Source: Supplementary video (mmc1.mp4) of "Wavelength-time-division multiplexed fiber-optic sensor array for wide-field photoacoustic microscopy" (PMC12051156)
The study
The authors build a photoacoustic microscope with four fiber-optic ultrasound sensors read through one photodetector, to image a wide field (5 × 8 mm) quickly, and test it on blood vessels in living, isoflurane-anaesthetised mice.

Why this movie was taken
It applies the system to a hypercapnic challenge. Top row: intestine (mouse supine, abdomen opened); bottom row: brain cortex (head fixed; skull thinned for cortical imaging). Left: photoacoustic vessel maps (maximum amplitude projections); there is no dye, and 532-nm pulses generate the signal, with mean intensity taken as haemoglobin. Colour runs from black (0) to white (1), arbitrary units. The paper attributes minor blood spots in its cortical images to skull thinning. Right: plots of percentage change in vessel density (blue), haemoglobin (Hb, orange) and vessel width (yellow). Protocol: baseline 0–40 s, 50% CO2 40–80 s, then CO2 off to 240 s; the ON/OFF state is printed. One image per 4 s; clock 4–240 s. Scale bars 1 mm.

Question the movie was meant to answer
Do vessels in intestine and brain change during and after CO2 exposure, how and when, and do the two tissues differ?

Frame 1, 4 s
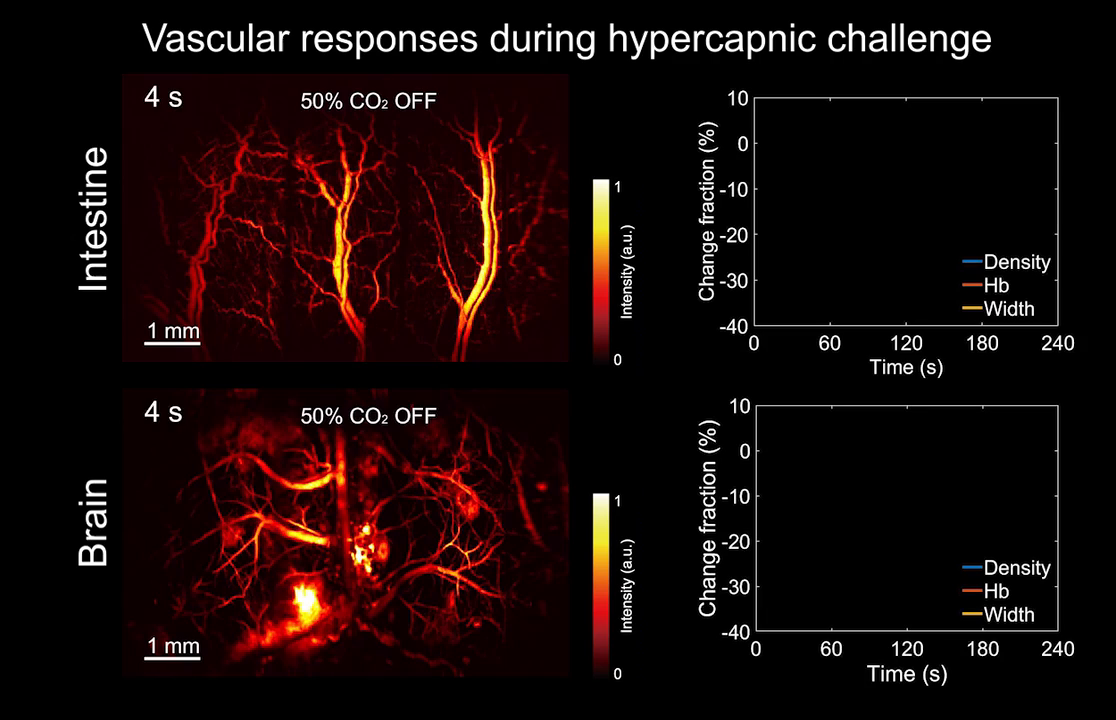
Two vascular beds are at rest under isoflurane, breathing without added CO2, and red cells themselves provide the contrast. Haemoglobin absorbs the 532-nm pulses, and because its oxygenated and deoxygenated forms absorb fairly similarly there, the signal mostly tracks how much blood each vessel holds. In the exposed intestine, three vascular trunks, each with paired channels (probably an artery alongside its vein), give off progressively finer branches that supply and drain the gut. In the cortex, large surface vessels, probably mostly veins, converge on a midline channel consistent with the superior sagittal sinus, while finer branches, some running beside a large vein and probably arterioles, spread over both hemispheres. The intense irregular patches beside the midline are probably blood from skull thinning and should not be read as perfusion.

Smooth muscle in the arteriole walls sets resistance in both beds. From other work, brief CO2 acidifies the arteriole wall in mouse cortex and dilates it within about 6 s (PMC11369082), but isoflurane already dilates these arterioles strongly in adult mice (PMC11568297), leaving less reserve. Chemoreceptor-driven sympathetic nerves can constrict gut vessels, competing with CO2's direct dilating action. The 50% CO2 challenge tests which influence wins in each tissue, although so strong a dose could also depress heart and blood pressure.

At 4 s, CO2 is off, both networks are blood-filled and the plots are still empty, so this is the baseline reference.

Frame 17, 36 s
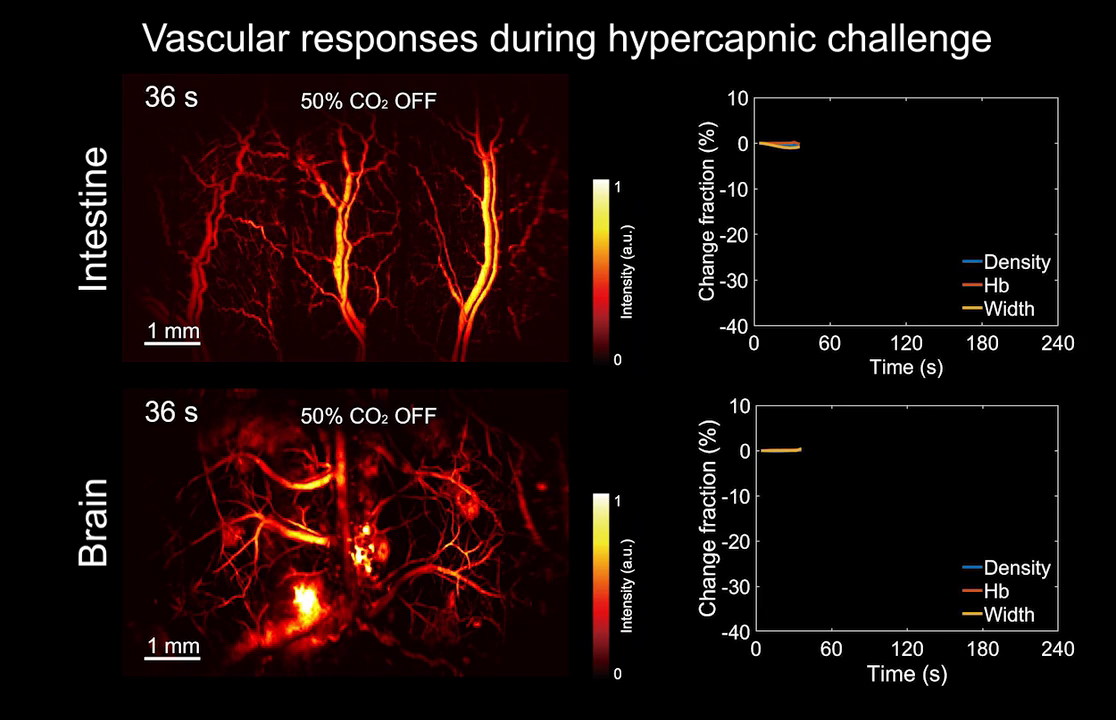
Both vascular beds hold steady through the baseline, so arteriolar tone, blood pressure and anaesthetic depth were probably roughly constant, although none of them was measured. The intestinal trunks and cortical vessels keep their branching pattern and haemoglobin signal with CO2 still off. All three cortical measures stay within about half a percent of zero.

In the intestine, vessel width slips by about 1% and levels off while haemoglobin stays near zero and density falls only slightly. A drift this small could reflect mild constriction as the exposed gut cools or dries, or gut movement and measurement noise. It precedes CO2, so it cannot be a hypercapnic response.

This flat baseline sets the floor for what follows: only changes well beyond about 1% should be credited to CO2. It also suggests that repeated laser scanning is not itself noticeably altering vessel calibre or blood content over this half-minute.

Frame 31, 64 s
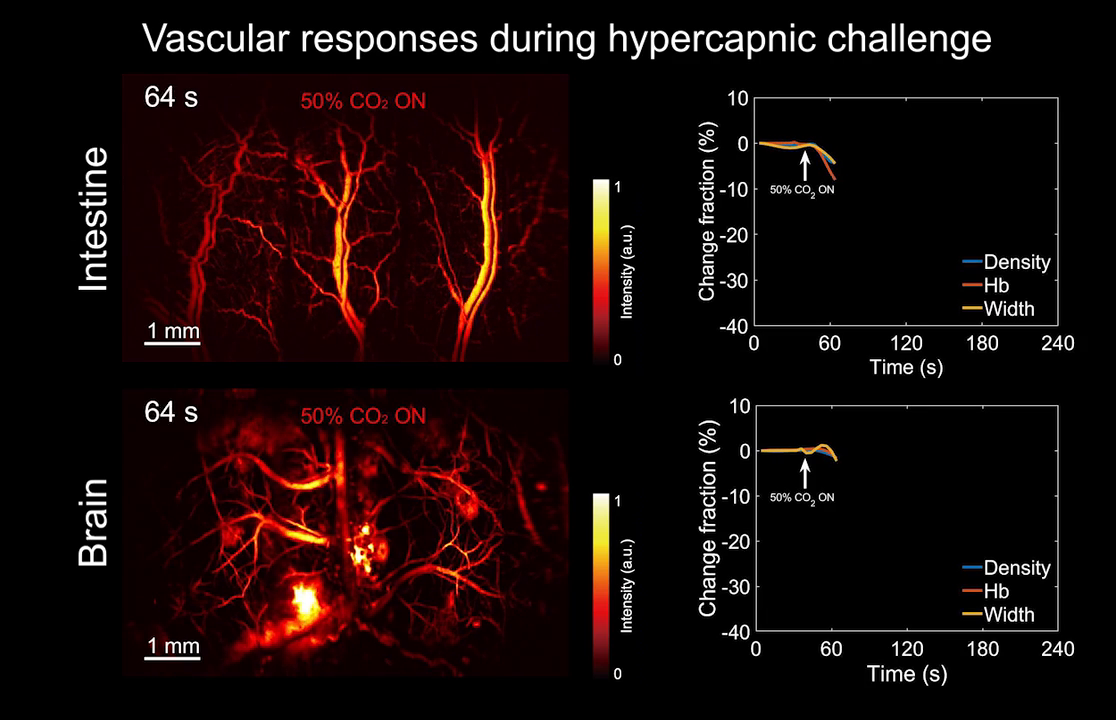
The gut vascular bed is losing blood and narrowing under CO2, while the cortex has barely begun to respond overall. For roughly 8–10 s after CO2 onset the intestine stays near baseline, a lag that plausibly covers gas delivery, lung uptake and circulation. It then declines at an accelerating rate: by 64 s haemoglobin is down about 8%, and width and density about 4–5%. Since a vessel's blood content scales with the square of its width, narrowing alone could explain most of the haemoglobin loss. The trunks lose about 7–12% of their signal, and the faintest branches at one margin of the field lose more, about a quarter. The trunks keep their layout, so the vessels are emptying modestly rather than closing.

Sympathetic constriction fits, but so does passive narrowing if CO2 depresses the heart and lowers pressure.

In the cortex the plotted averages hide opposite changes. Width rises about 1% near 52–56 s, then all three measures slip to about −2%, as some large veins begin to lose signal. Between 60 and 64 s, however, thin branches beside a large vein in one hemisphere start to gain blood signal. They are probably arterioles, and their filling fits CO2's expected relaxation of cerebral arterioles, beginning 20–24 s after gas onset.

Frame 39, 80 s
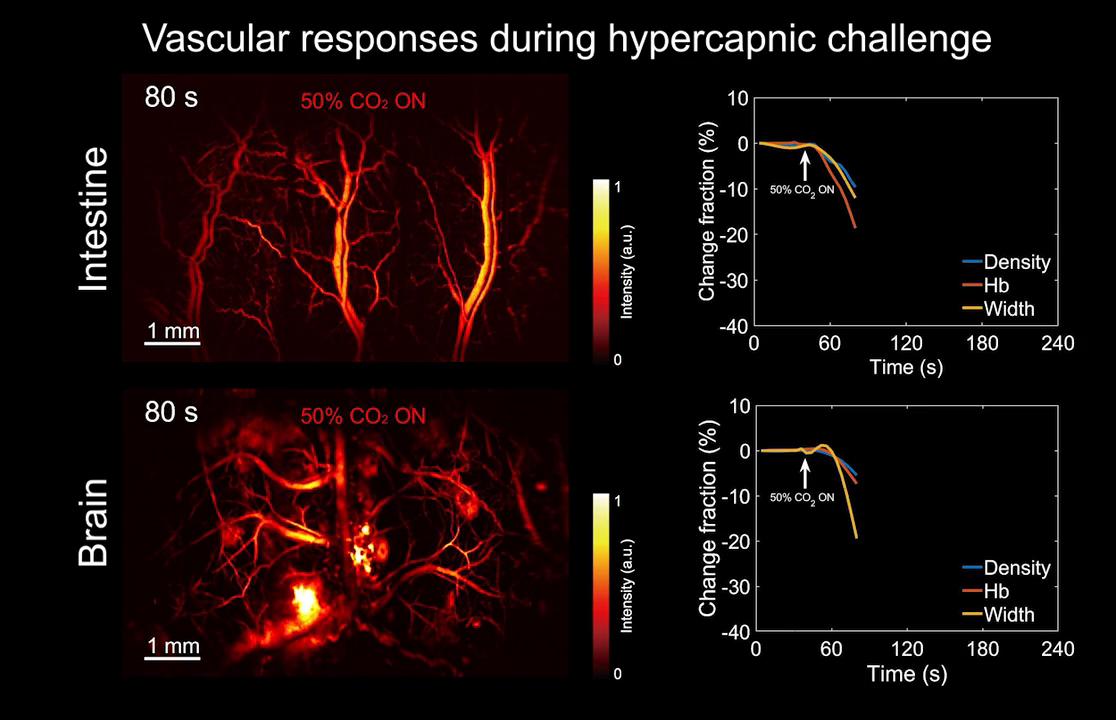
The cortical circulation splits under CO2: probable arterioles fill briefly while the veins lose blood. In one hemisphere, two thin branching trees beside a large vein gain about 20–50% in blood signal by 68–76 s, and more where one meets the vein, while the neighbouring vein and its tributaries fade. A change in light or sound coupling would not follow vessel identity so closely, so CO2 probably does relax some arterioles here. It passes quickly in one tree, which is fading by 80 s.

The plotted averages show the net loss: cortical width falls by a little over 1% per second, from about −2% to −19%, with haemoglobin at −7% and density at −5%. Resolved surface veins narrow far less, from nothing to about 10%, and mostly lose intensity, so the width average probably reflects other, smaller vessels. The blood patches beside the midline barely change, which makes the venous loss real and dilutes the haemoglobin average if they are included.

The gut keeps losing blood, to about −18% haemoglobin, −12% width and −10% density. Its trunks lose about a fifth to a quarter of their signal and the margin branches over a third.

Veins emptying behind filled arterioles suggests that inflow pressure is failing. In awake rats, very high CO2 halves the heart rate (PMC5029904), although blood pressure was not measured here. Neither response has levelled off as CO2 exposure ends.

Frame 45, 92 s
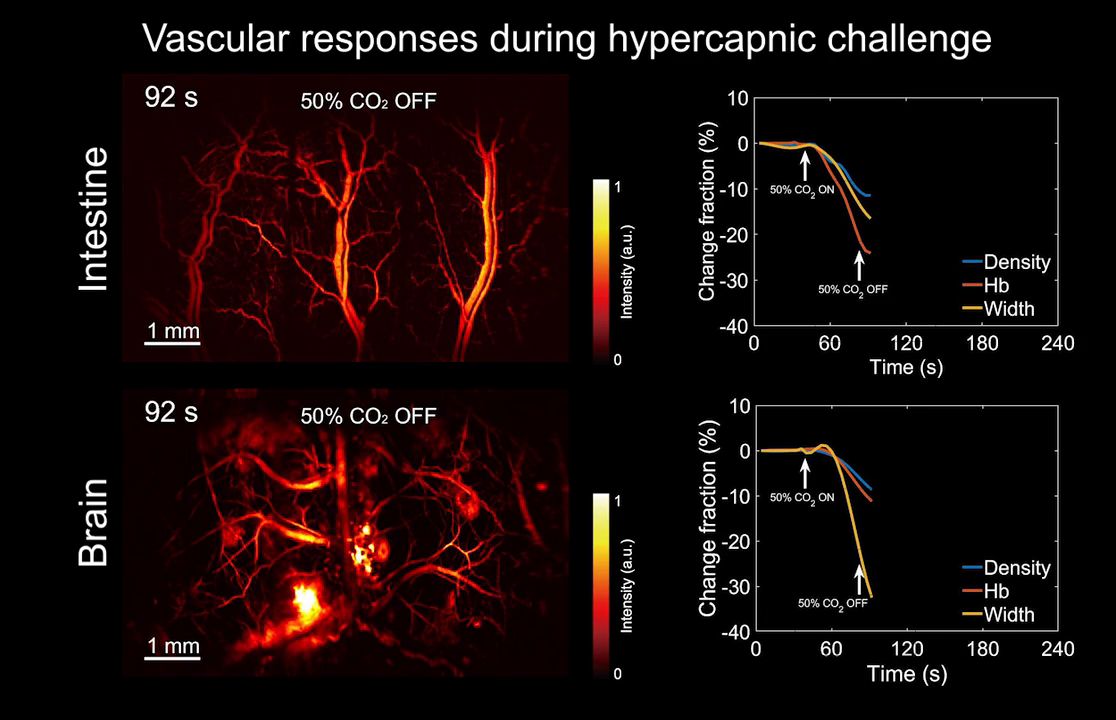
The gut bed is approaching the floor of its response about 10 s after CO2 is withdrawn, while the cortex keeps losing blood. Intestinal haemoglobin slows to a near-stop at about −24% and density at −11%, although width still slips to −16%. The trunks have lost roughly a quarter to a third of their signal and the margin branches about half. This delay resembles the lag at CO2 onset, so the lungs and circulation are probably just beginning to clear the gas. The gut wall under one trunk has also moved by about 50 µm since baseline, perhaps through contraction or laboured breathing, so some of the local loss there could come from focus.

Cortical width falls from −19% to −32%, with haemoglobin reaching −11% and density −8.5%. The brief arteriolar filling is ending: one of the two probable arteriolar trees has dropped below baseline and the other has given back much of its gain. Falling inflow pressure would explain arterioles emptying while CO2 is probably still high. Because the two tissues needed different body positions, they were probably recorded in separate runs, so their timing need not reflect one shared pressure change.

A uniform 32% narrowing should roughly halve blood content, but outside the blood patches the cortical vessels lose about 17%, and resolved veins keep their calibre to within about 10% while fading. Width probably weights small vessels, and extravascular blood blunts the haemoglobin measure.

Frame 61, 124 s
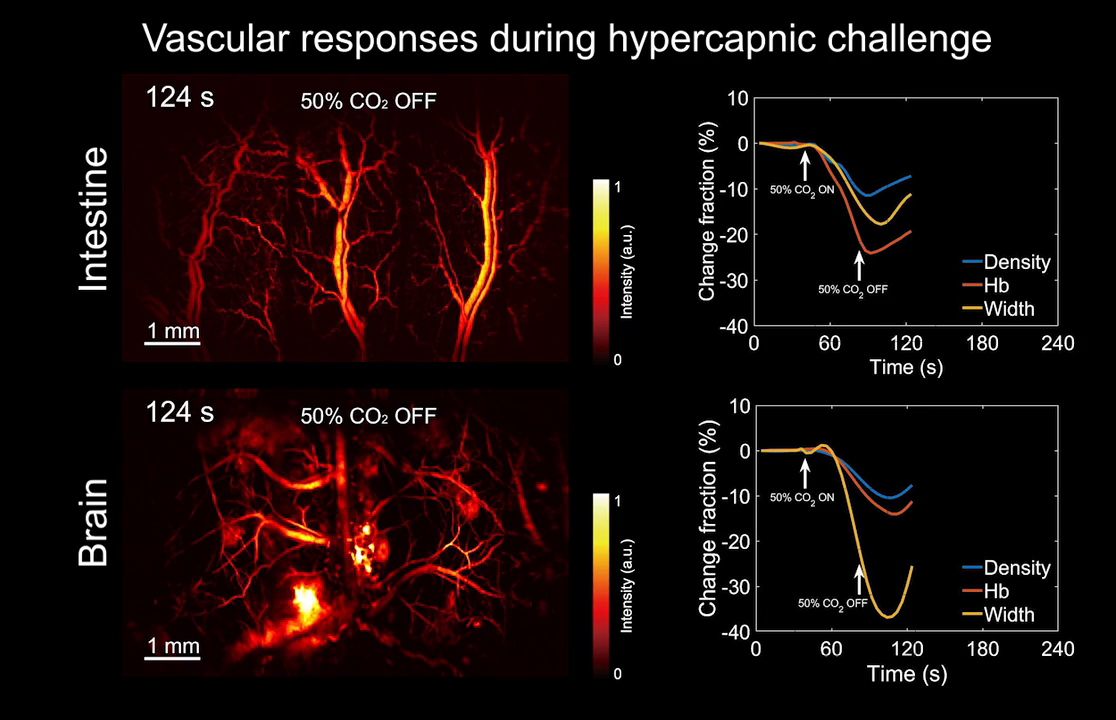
Both vascular beds pass their low point and begin refilling, so the loss is at least partly reversible, which argues against drift or vessel damage. In the gut, density and haemoglobin turn first, near 90 s (−11% and −24%), while width bottoms near 100 s at −18%. The large trunks turn first, from about 90 s, whereas the fine branches at the margin reach their low near 100 s at roughly half their starting signal. The order suggests that blood returns to the large vessels before it reaches the periphery. By 124 s density, haemoglobin and width stand near −7%, −19% and −11%.

The cortex turns later, with all three measures bottoming at about 105–110 s, when its vessels outside the blood patches hold about 20% less signal. Width then rebounds fastest, from −37% to about −25%, while haemoglobin and density regain only about 3 points. The later reversal echoes the cortex's later onset.

Falling CO2 alone should constrict cerebral arterioles, yet the cortical bed refills, veins included. Recovering pressure and cardiac output would explain that, as would release of active constriction; the maps cannot separate them.

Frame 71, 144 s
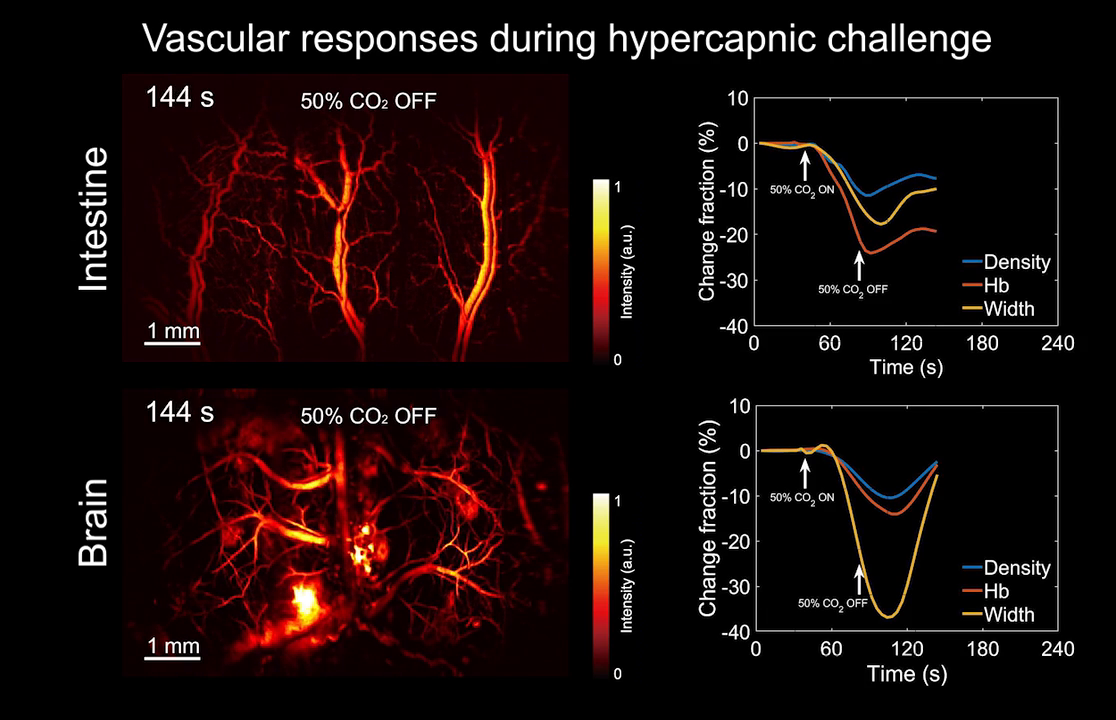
The two beds now part ways: the cortex refills almost to baseline while the gut stalls partway. Cortical width climbs about 1% per second, from −25% to −5%, roughly as fast as it fell. Haemoglobin and density recover to about −3%, and the cortical branches look fuller on both sides of the midline. This nearly complete reversal argues against lasting vessel damage or clotting, and the curves have not yet levelled off.

In the gut, recovery stalls near 130 s. Width flattens at about −10%, while haemoglobin (−19%) and density (−8%) stop rising and dip by less than a point, too little to call a second decline. The stall reaches both trunks and fine branches, with the margin branches still more than a third below baseline. A 10% narrowing predicts about 19% less blood, so the remaining loss fits vessels held narrow.

If pressure is recovering in both preparations, low pressure alone cannot explain the stalled gut. Lingering sympathetic or catecholamine-driven constriction is a plausible addition, since cerebral vessels are generally less sensitive to it. Cooling of the exposed gut, or incomplete pressure recovery in that run, remains possible.

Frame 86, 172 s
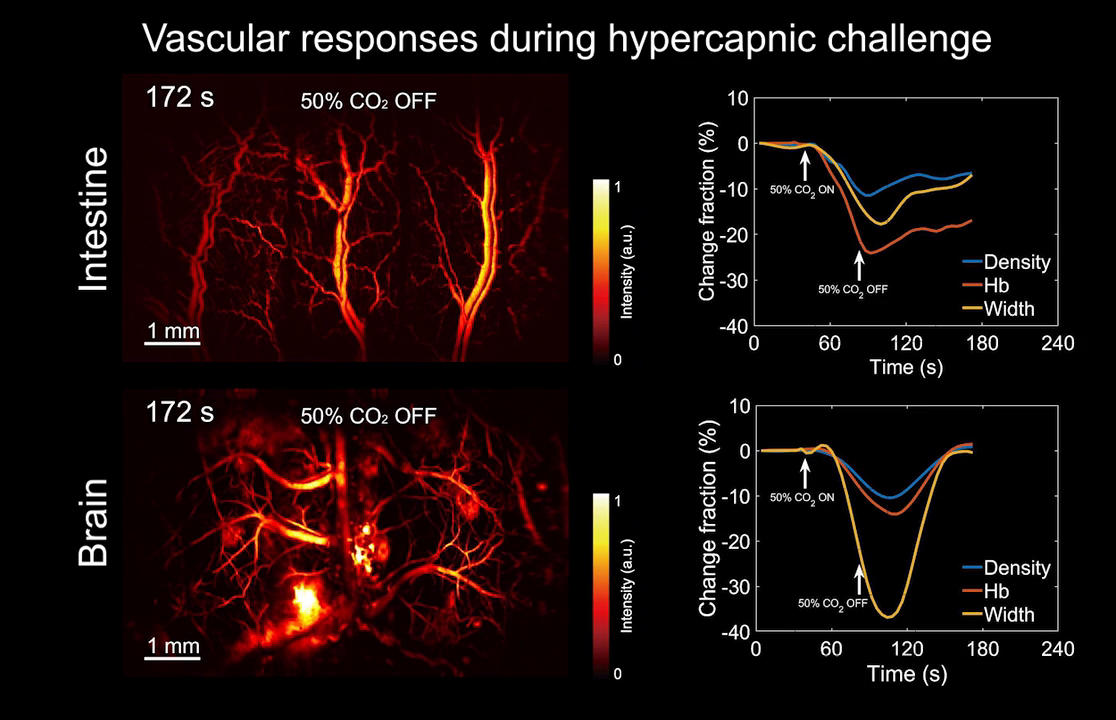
The cortex completes its recovery, while the gut resumes refilling slowly, chiefly in its fine branches. Cortical width climbs from −5% to about zero by 160 s, then holds there, about 80 s after CO2 withdrawal. Plotted haemoglobin and density edge to only about +1.5% and +1%, but the mapped vessels outside the blood patches rise to about 4% above baseline, in both hemispheres, with some thin branches and probable arterioles up 15% or more. That is consistent with a mild rebound hyperaemia, the overfilling that can follow a fall in cerebral blood flow. These maps show blood content rather than flow, and one blood patch also gains about 2%, so a small change in head position or coupling may contribute.

In the gut, width rises from −10% to −7%, mostly after 164 s, haemoglobin from −19% to −17%, and density to about −6.5%, consistent with slowly fading constriction or gradually returning pressure. Fine branches between the trunks regain several points, and in one area almost all of their signal, while the trunks gain only about 2 points and stay roughly 17–20% down. A 7% narrowing predicts only about 14% less blood, and the remaining shortfall lies increasingly in the large vessels.

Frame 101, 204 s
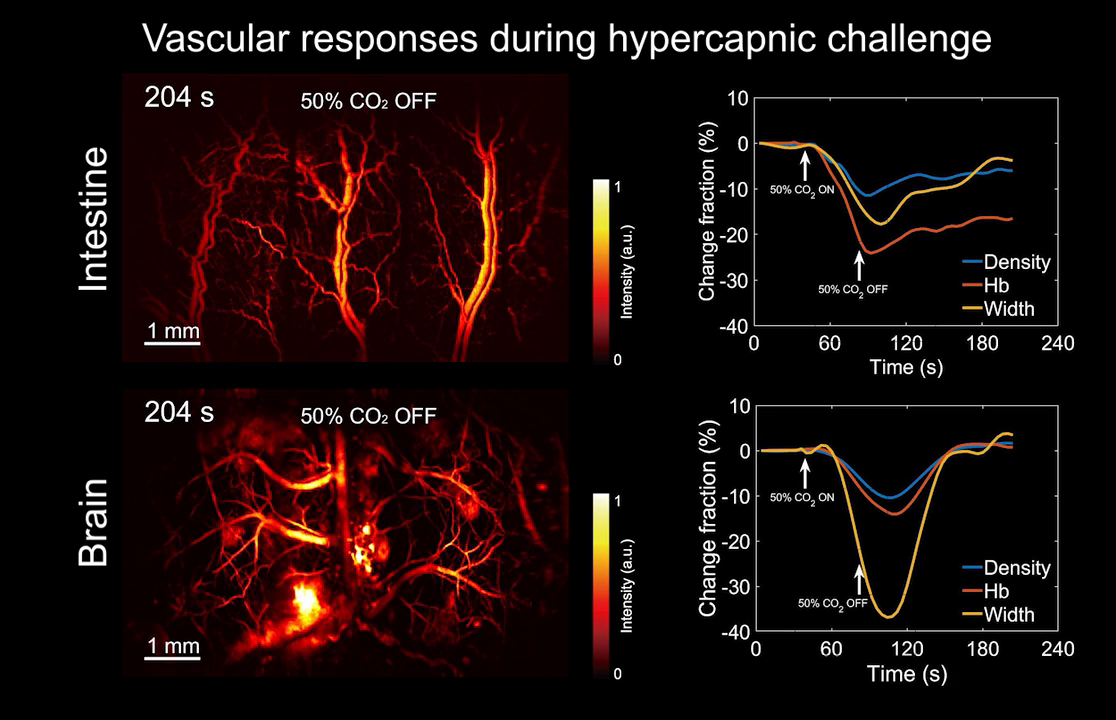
The gut's fine branches regain most of their blood while its trunks do not, and the cortex sits slightly overfilled. Intestinal width climbs from −7% to about −3.5% by 190 s, then levels off, but haemoglobin stays near −16.5% and density near −6%. A 3–4% narrowing predicts only about 7% less blood, so average calibre no longer explains the deficit. The map places it: the trunks stay about 16–19% below baseline, while several fine-branch areas are back near or slightly above it, though margin branches are still about a fifth down. The mesenteric veins are a blood reservoir, so low venous filling or lingering venous constriction would fit; fewer red cells per vessel is also possible. The gut wall has not returned fully to its starting position, so focus or acoustic coupling could lower the trunk signal too.

Cortical width rises after about 180 s to nearly +4% by 200 s, then flattens. The mapped vessels are about 5% above baseline and the probable arteriolar trees higher still, which supports mild late overfilling. Plotted haemoglobin nevertheless slips from +1.5% to about +1%, with density at +1.7%, and one blood patch is up about 3%, so some of the apparent gain may not be vascular.

